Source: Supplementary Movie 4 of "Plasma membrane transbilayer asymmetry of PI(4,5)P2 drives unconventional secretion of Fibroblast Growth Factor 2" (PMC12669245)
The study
The authors use artificial vesicles and CHO-K1 cells to test whether unequal distribution of the lipid PI(4,5)P2 between the two membrane leaflets affects how the protein FGF2 forms membrane pores and crosses membranes.

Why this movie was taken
It is one of three conditions compared, the asymmetric one. A cell-free giant unilamellar vesicle with plasma membrane-like lipids and 5 mol% PI(4)P was treated with the kinase PIP5K1C, Mg2+ and ATP to make PI(4,5)P2 in the outer leaflet, then washed. Recombinant FGF2-GFP (200 nM) and Alexa-647 were present outside. Confocal panels: top left, red, Rhodamine-PE membrane marker; top right, green, FGF2-GFP; bottom left, grey, Alexa-647, a small (about 1 kDa) tracer used to test membrane permeability; bottom right, merge. Printed clock (h:min:s) runs from 00:25:00 to 00:40:30; zero is FGF2-GFP addition. Frame spacing may be uneven. Scale bar probably 10 µm, as in the companion movies.

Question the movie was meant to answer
Does the vesicle's permeability to the tracer change during incubation with FGF2-GFP, and if so, when?

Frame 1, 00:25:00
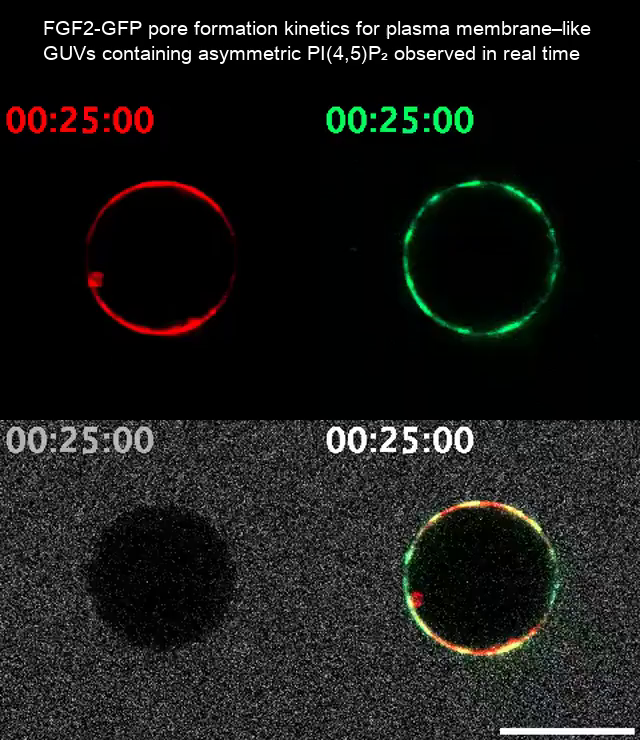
The vesicle is a stripped-down plasma membrane turned inside out: its outer leaflet, where PIP5K1C has converted PI(4)P to PI(4,5)P2, stands in for the cytosolic leaflet of a cell. In cells, FGF2 leaves without a signal peptide. Other work shows that it binds PI(4,5)P2 at the inner leaflet, oligomerizes and probably opens a lipid-lined toroidal pore, and that heparan sulfate chains outside then capture it (PMC5601999). This vesicle has no cells, ATP-driven transporters or other secretion machinery, so a leak would come from FGF2 acting on lipid or from spontaneous membrane failure; in a related assay 12 to 14% of vesicles leaked without any protein (PMC10267887). Alexa-647 tests for leakage, because an intact bilayer excludes it and an open pore of sufficient size should admit it.

After 25 minutes with protein, FGF2-GFP has already been recruited, concentrating along the membrane in uneven patches that are probably clusters or oligomers, though lipid domains could also produce them. The membrane still holds as a barrier: the lumen is dark for tracer against the labelled bath. A small Rhodamine-PE-positive body just inside the rim lacks obvious FGF2-GFP, which fits membrane sheltered from both kinase and protein. The weak Rhodamine-PE flanks probably reflect polarized excitation rather than missing lipid. So binding has occurred without detectable permeabilization.

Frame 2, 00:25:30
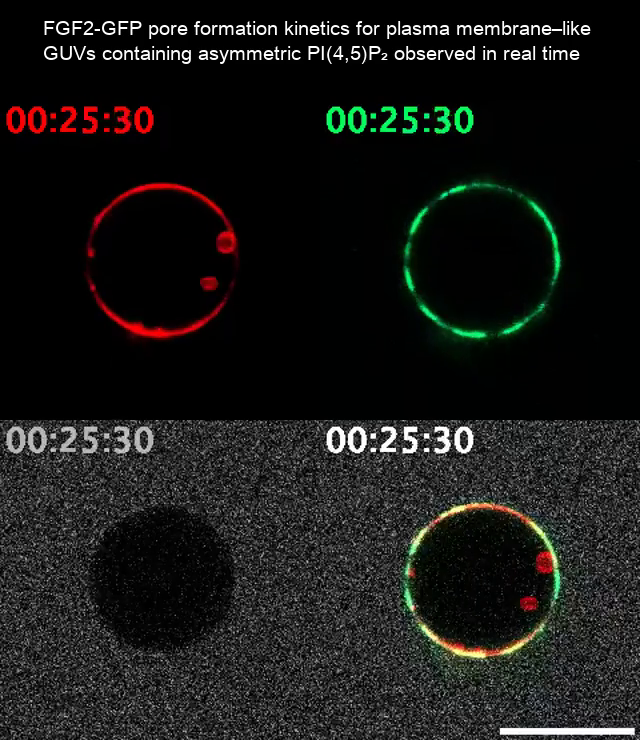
The membrane still holds as a barrier: the lumen remains as dark for Alexa-647 as it was 30 seconds ago, so bound FGF2-GFP has not yet opened a detectable path for the tracer. The FGF2-GFP patches, however, have a new arrangement around the rim, with one flank now more strongly decorated. The patches are therefore not fixed in place, probably because protein clusters or domains drift in a fluid bilayer, although rotation of the whole vesicle would look similar.

Two Rhodamine-PE-positive bodies now lie inside on the opposite side from the earlier one, one of them ring-like. They are probably small enclosed vesicles diffusing through the confocal plane, not membrane budding inward in response to FGF2. Neither carries visible FGF2-GFP, as expected if PIP5K1C never reached them to make PI(4,5)P2. That also means their lack of label cannot show on its own whether FGF2 has entered the lumen.

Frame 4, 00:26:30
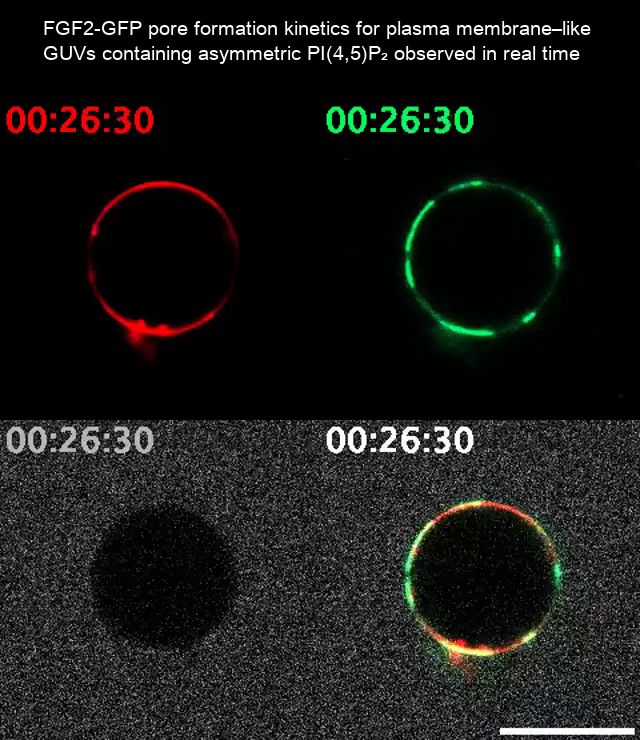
The membrane is still sealed to Alexa-647 at 26.5 minutes: the lumen stays dark while FGF2-GFP continues to redistribute over the surface. The protein now occupies fewer, longer stretches separated by dim gaps, and Rhodamine-PE runs unbroken through some of those gaps, so the bilayer continues where FGF2-GFP is sparse. Clusters may be merging as they diffuse, but vesicle rotation could equally bring a different part of the surface into the plane. Either way, this much clustering has not produced a detectable leak.

The two enclosed bodies left the plane one after the other, the smaller first, which supports the idea that they are free or loosely held vesicles. Outside, a wisp of Rhodamine-PE-positive membrane now trails from the rim, where a faint FGF2-GFP haze was already present. It is probably an attached tubule or lipid fragment coming into focus; FGF2-driven outward deformation cannot be excluded, but the barrier holds beside it.

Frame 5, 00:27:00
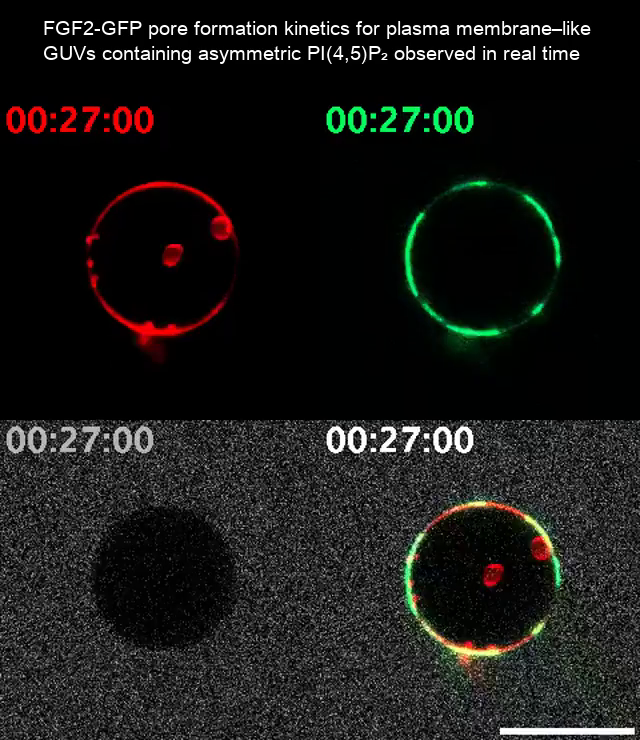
The membrane remains sealed to Alexa-647 at 27 minutes, with the lumen as dark as before, while its shell turns slightly. Most FGF2-GFP patches, the Rhodamine-PE beads lining the inner face beneath them and the base of the external wisp all shifted by about 7 degrees in the same sense, as expected if coat, beads and wisp are carried on one rotating membrane. Rotation does not account for everything: the upper-pole patch did not follow, two stretches on one flank now form a continuous arc, and the opposite flank has gained a longer stretch. Clusters or domains are probably also drifting and coalescing, though patches could equally arrive from above or below the plane.

Two larger Rhodamine-PE-positive bodies are back inside, one near the centre and one against the rim, consistent with enclosed vesicles moving through the plane. The small beads turn with the coat, so they are probably attached to the membrane, as docked vesicles or inward buds. Buds from the coated surface might carry FGF2-GFP, but the beads show none clearly, so attached vesicles seem more likely. Neither reading implies an open pore.

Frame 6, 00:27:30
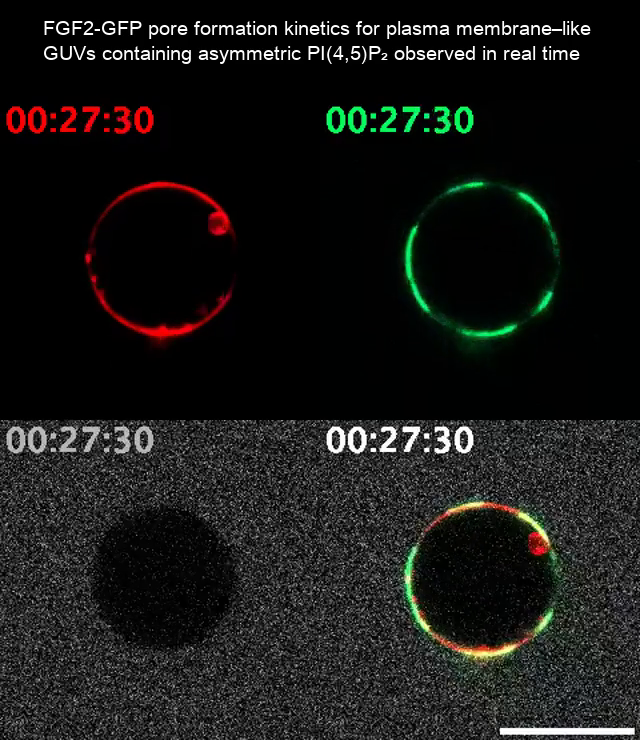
The whole vesicle, or at least its membrane shell, has gone on turning, by roughly another 10 degrees. FGF2-GFP patches around nearly the entire rim shifted in the same rotational sense, and the Rhodamine-PE beads on the inner face and the base of the outer wisp moved with them. Brownian turning or bath flow could cause it. Because beads and wisp keep travelling with the coat, both are probably attached to the membrane. The dim Rhodamine-PE flanks did not turn with it, which supports polarized excitation.

Rotation does not explain everything: one flank stretch of FGF2-GFP has faded to a faint trace, so protein there dispersed or tilted out of plane. The central enclosed body and most of the outer wisp have also left the plane, as loosely held membrane would.

The lumen still excludes Alexa-647 at 27.5 minutes, so there is no detectable leak.

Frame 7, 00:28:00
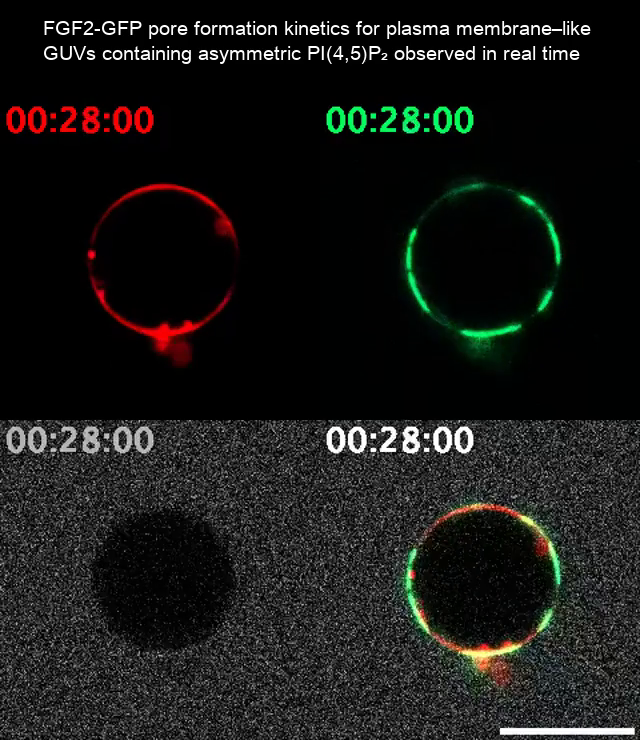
The bilayer still excludes Alexa-647 at 28 minutes, so FGF2-GFP continues to reorganize without a detectable leak. The patches no longer move in a common sense: those at the lower pole and beside it hold nearly still, while the stretch that had faded on one flank is bright again, the neighbouring arc has shortened and the upper-pole patch has dimmed. Such uneven changes fit clusters or domains drifting along the membrane or tilting through the plane better than further in-plane turning. The quick recovery also makes lasting loss of protein from that flank unlikely.

Outside the lower pole, Rhodamine-PE-positive membrane has returned at the wisp's earlier site, now as a stalk-like piece with a dimmer, rounded body beyond it. The recurrence suggests a tethered tubule or vesicle swinging through focus. FGF2-GFP haze covers the near part, but little is evident on the far body, which may carry less PI(4,5)P2 or lie out of focus. The enclosed body near the opposite rim has blurred, probably by leaving the plane.

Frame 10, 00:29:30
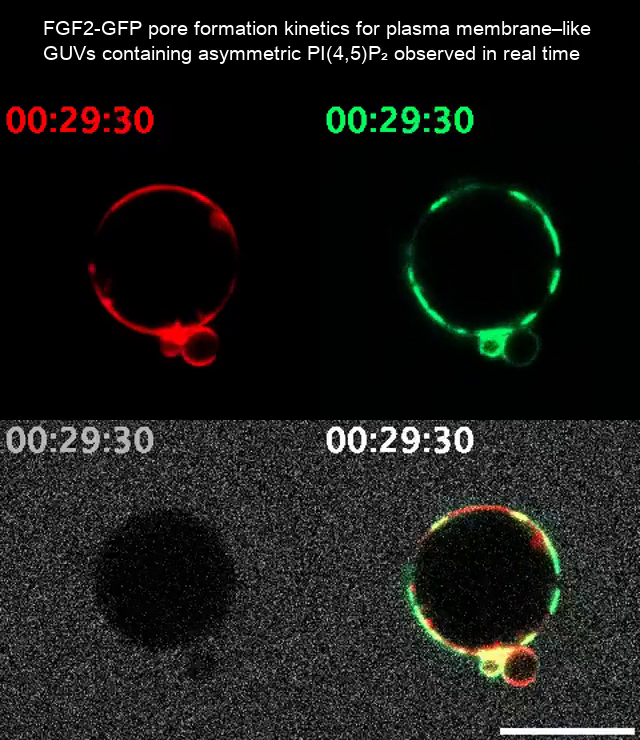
The membrane still excludes Alexa-647 at 29.5 minutes; any brightening of the lumen is too slight to separate from noise. The membrane at the lower pole has come into focus as two attached vesicles, replacing my tubule-like reading. The smaller one and its junction with the parent rim carry dense FGF2-GFP. The larger one, now sharply outlined by Rhodamine-PE, carries only a faint ring, so poor focus no longer explains its weak label. It probably has less accessible PI(4,5)P2. If so, its bilayer may be docked rather than freely exchanging lipids with the coated membrane. It also excludes tracer, leaving a small shadow in the bath. The vesicles most likely swung into the plane, and nothing shows FGF2 budding them off.

Attached beads and most FGF2-GFP patches turned together by roughly 10 degrees, indicating another rotation of the shell. The long lower-pole patch split, while a new upper patch appeared, so clusters also rearranged or moved through the plane.

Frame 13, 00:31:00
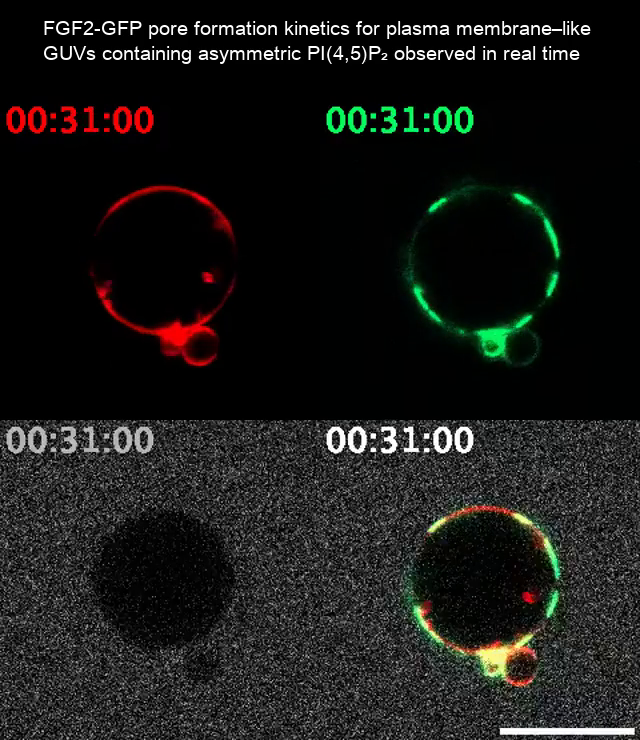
The membrane remains sealed to Alexa-647 at 31 minutes, and its FGF2-GFP coat has been comparatively stable for 90 seconds. Most patches kept their order and approximate places, and neighbours on the more heavily coated flank stayed separate, with a clearer gap between the upper two. They therefore seem to be lasting assemblies or domains, which weakens my earlier suggestion of ready coalescence. On the opposite flank, the long stretch lost its upper end, by local drift or tilt out of plane.

The larger attached vesicle still has only a faint FGF2-GFP ring beside densely coated membrane. In fluid bilayers, lipids usually spread over a few micrometres within seconds to tens of seconds, so this lasting contrast supports docking without a shared outer leaflet, although trapping of PI(4,5)P2 in clusters could also slow exchange. This vesicle excludes tracer too.

A Rhodamine-PE-positive body without obvious FGF2-GFP reappeared in the lumen, probably an enclosed vesicle drifting into the plane.

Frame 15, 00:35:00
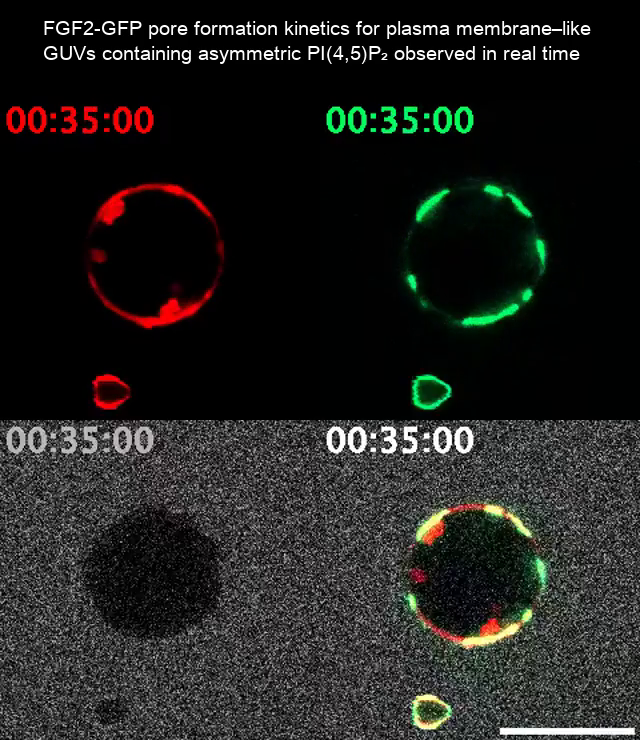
The membrane still holds most Alexa-647 out at 35 minutes, and the faint new signal in the lumen is not good evidence of a leak. The lumen has risen from about 15% to 24% of bath level, but the bath itself is a third brighter and background FGF2-GFP signal has risen both inside and outside the vesicle. The section is also narrower, 10.0 µm against 11.2 µm at 25 minutes, as for a cut at least 2 µm from the equator. A plane nearer a pole collects more out-of-focus bath and coated membrane, which explains all of this without tracer entry. A small slow leak cannot be excluded, and any onset would fall in the unrecorded 3.5 minutes.

FGF2-GFP remains in bright, separate stretches, as it was before the recording gap. Rhodamine-PE-positive bodies on the inner face still lack clear FGF2-GFP.

The attached vesicle pair is gone from the lower pole, by detachment, by turning or because the plane has moved. A separate small vesicle nearby, just under 3 µm across, carries FGF2-GFP around its whole rim, yet largely excludes tracer, so dense binding alone does not ensure rapid leakage.

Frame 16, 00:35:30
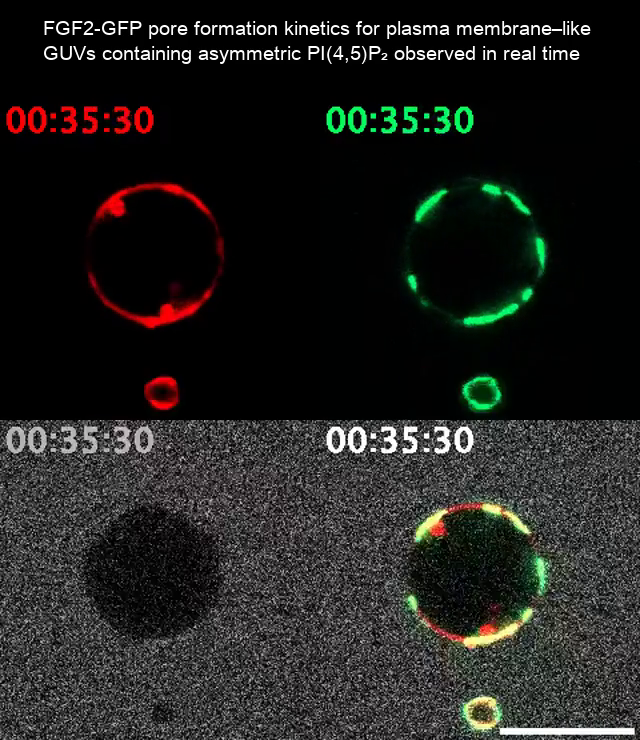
The membrane keeps most Alexa-647 out at 35.5 minutes, and the lumen shows no clear rise above its level of 30 seconds ago. Because the vesicle's cross-section and the bath are unchanged, this is a fair comparison, and it gives no sign of progressive entry. It does not exclude pores: by rough estimate, a single pore of 2 nm radius held open would need about half an hour to fill this lumen, and a narrower one longer, so 30 seconds of leakage could hide in the noise.

FGF2-GFP patches and the gaps between them barely moved, again suggesting lasting assemblies or domains. Inside, the flank Rhodamine-PE body disappeared and the two larger clumps shrank, probably as loosely held vesicles left the plane.

The small coated vesicle, if it is the same one, moved about 4 µm sideways, as free Brownian diffusion would allow, so it is not tethered at a fixed site. Its teardrop outline rounded up, indicating a slack membrane or movement during scanning. It still casts a tracer shadow despite its continuous FGF2-GFP coat.

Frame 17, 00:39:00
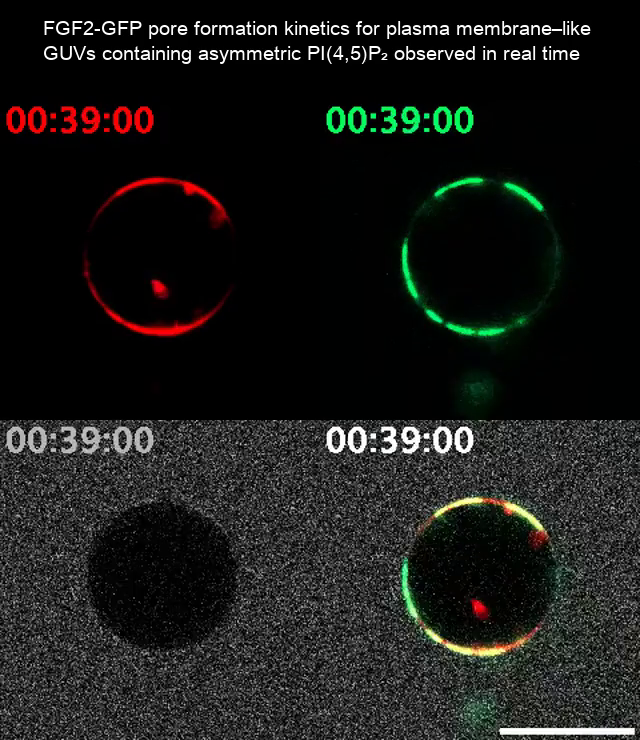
The membrane is still sealed to Alexa-647 at 39 minutes. The lumen, at about 12% of bath level, is as dark as in the early frames and darker than at 35 to 35.5 minutes. Passive pores could not pump tracer back out, so the extra signal then was bath light collected in a cut nearer the vesicle's pole. The section is now about 13% wider, as expected nearer the equator, and the small coated vesicle has blurred to an FGF2-GFP haze, also fitting a focal shift.

FGF2-GFP remains in bright, separate stretches. One flank has gained a long arc and the other has lost its bright patch, but the 3.5-minute gap and new plane prevent separating turning from cluster drift. Rhodamine-PE is about 1.5 times brighter beneath the upper-pole patches than in the gap between them, so the patches may coincide with lipid domains as well as protein clusters. Rhodamine-PE-positive bodies inside still lack clear FGF2-GFP. Thus lasting recruitment and probable clustering have not yet produced a detectable tracer-permeable pore here; assembly may be incomplete, or openings too rare or brief to detect.

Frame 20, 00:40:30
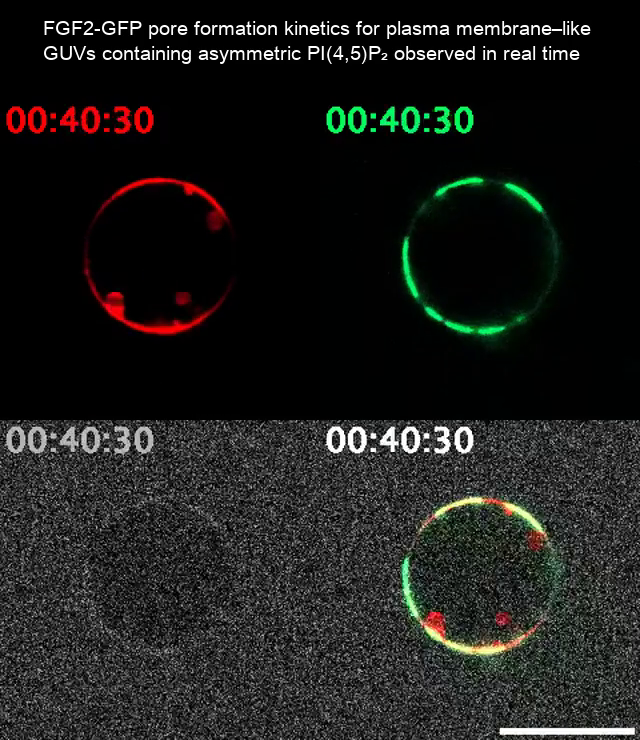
The membrane has become permeable to Alexa-647, abruptly, between 40:00 and 40:30. The lumen was still dark at 40:00, at 14% of bath level, and reached 79% within 30 seconds, about three-quarters of the way. The vesicle's size, the bath and the FGF2-GFP pattern held steady, so this is not a focal effect.

The speed needs a large open area. Taking the 2 nm pore radius of my earlier estimate, roughly 70 or more pores would have to open almost together; one opening would have to be about 0.1 µm wide. FGF2 oligomers may have reached a critical state and opened cooperatively, but a rupture that reseals is also possible, since the bilayer remains round and continuous. The long lag after recruitment indicates that opening, rather than binding, was limiting here.

FGF2-GFP stayed in the same separate stretches, so any decisive change lay below optical resolution. Protein translocation cannot be judged: free FGF2-GFP is too faint to show even in the bath, so entry of unbound protein would be invisible. In similar vesicles, visible luminal FGF2 needed heparin inside to trap it (PMC5601999), and none is mentioned here. Without the companion conditions, asymmetry cannot be assigned as the cause.

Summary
The vesicle presents PI(4,5)P2, made by PIP5K1C on its outer leaflet, to FGF2-GFP in the bath, modelling the cytosolic face of a plasma membrane. Other work shows that FGF2 binds this lipid, oligomerizes and probably opens toroidal pores (PMC5601999). Here FGF2-GFP was already bound in uneven patches at 25:00, and within two minutes these gave way to fewer, longer stretches separated by dim gaps. They partly turned with the membrane shell, carrying attached beads and vesicles, and partly rearranged, probably as protein clusters or lipid domains. Throughout, Rhodamine-PE-positive bodies inside lacked clear FGF2-GFP, consistent with membrane sheltered from kinase and protein. The bilayer kept Alexa-647 out through 40:00; a faint lumen signal at 35:00 to 35:30 came with a brighter bath and a narrower section and was gone by 39:00, so it was out-of-focus bath. Between 40:00 and 40:30 tracer filled about three-quarters of the lumen's deficit while the vesicle stayed round and coated. Binding thus long preceded permeabilization. A cooperative change in FGF2 assemblies may have opened the membrane, although transient rupture is possible.

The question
Yes, permeability changed, abruptly, between 40:00 and 40:30 after FGF2-GFP addition. The lumen stayed at 12 to 15% of bath level in comparable sections from 25:00 to 40:00, then reached 79% at 40:30 without vesicle shrinkage or a new FGF2-GFP pattern. The movie answers whether and when clearly for this one vesicle, but the mechanism only partly. It cannot separate many FGF2 pores from one large, brief opening or from spontaneous failure, and it ends before showing whether the lumen equilibrates or the membrane reseals. It cannot test protein crossing, because free FGF2-GFP is not visible even in the bath. In the companion movies, one symmetric vesicle first brightened inside at 1:45 and another, kinase-treated, at 1:27, both later than here. That order fits an effect of asymmetry, but one vesicle per condition cannot establish it.

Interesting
First, tracer entry took under 30 seconds after a lag of more than 40 minutes. By rough estimate a single pore of 2 nm radius would need about half an hour, so roughly 70 or more such pores, or one hole near 0.1 µm wide, opened. The symmetric companion vesicle instead filled over about 15 minutes, so the open area differs greatly between vesicles. The speed is certain, the cause is not. Faster imaging with graded dextrans, plus oligomerization-defective FGF2, would test this.

Second, a small vesicle coated all round by FGF2-GFP still excluded most tracer at 35:00 and 35:30, although a small lumen should fill faster. Dense binding may not suffice, or pore opening may be a rare event that scales with membrane area. I am moderately confident, because its history is unknown; leak times across many sized vesicles would help.

Third, FGF2-GFP stayed in separate stretches, with Rhodamine-PE also brighter beneath them, and from 29:30 an attached vesicle remained nearly bare beside dense coat. Lipid domains or trapped PI(4,5)P2 may restrict mixing; the pattern is clear, its cause a guess. Bleaching recovery, together with PI(4,5)P2 and lipid-phase probes, could distinguish these.

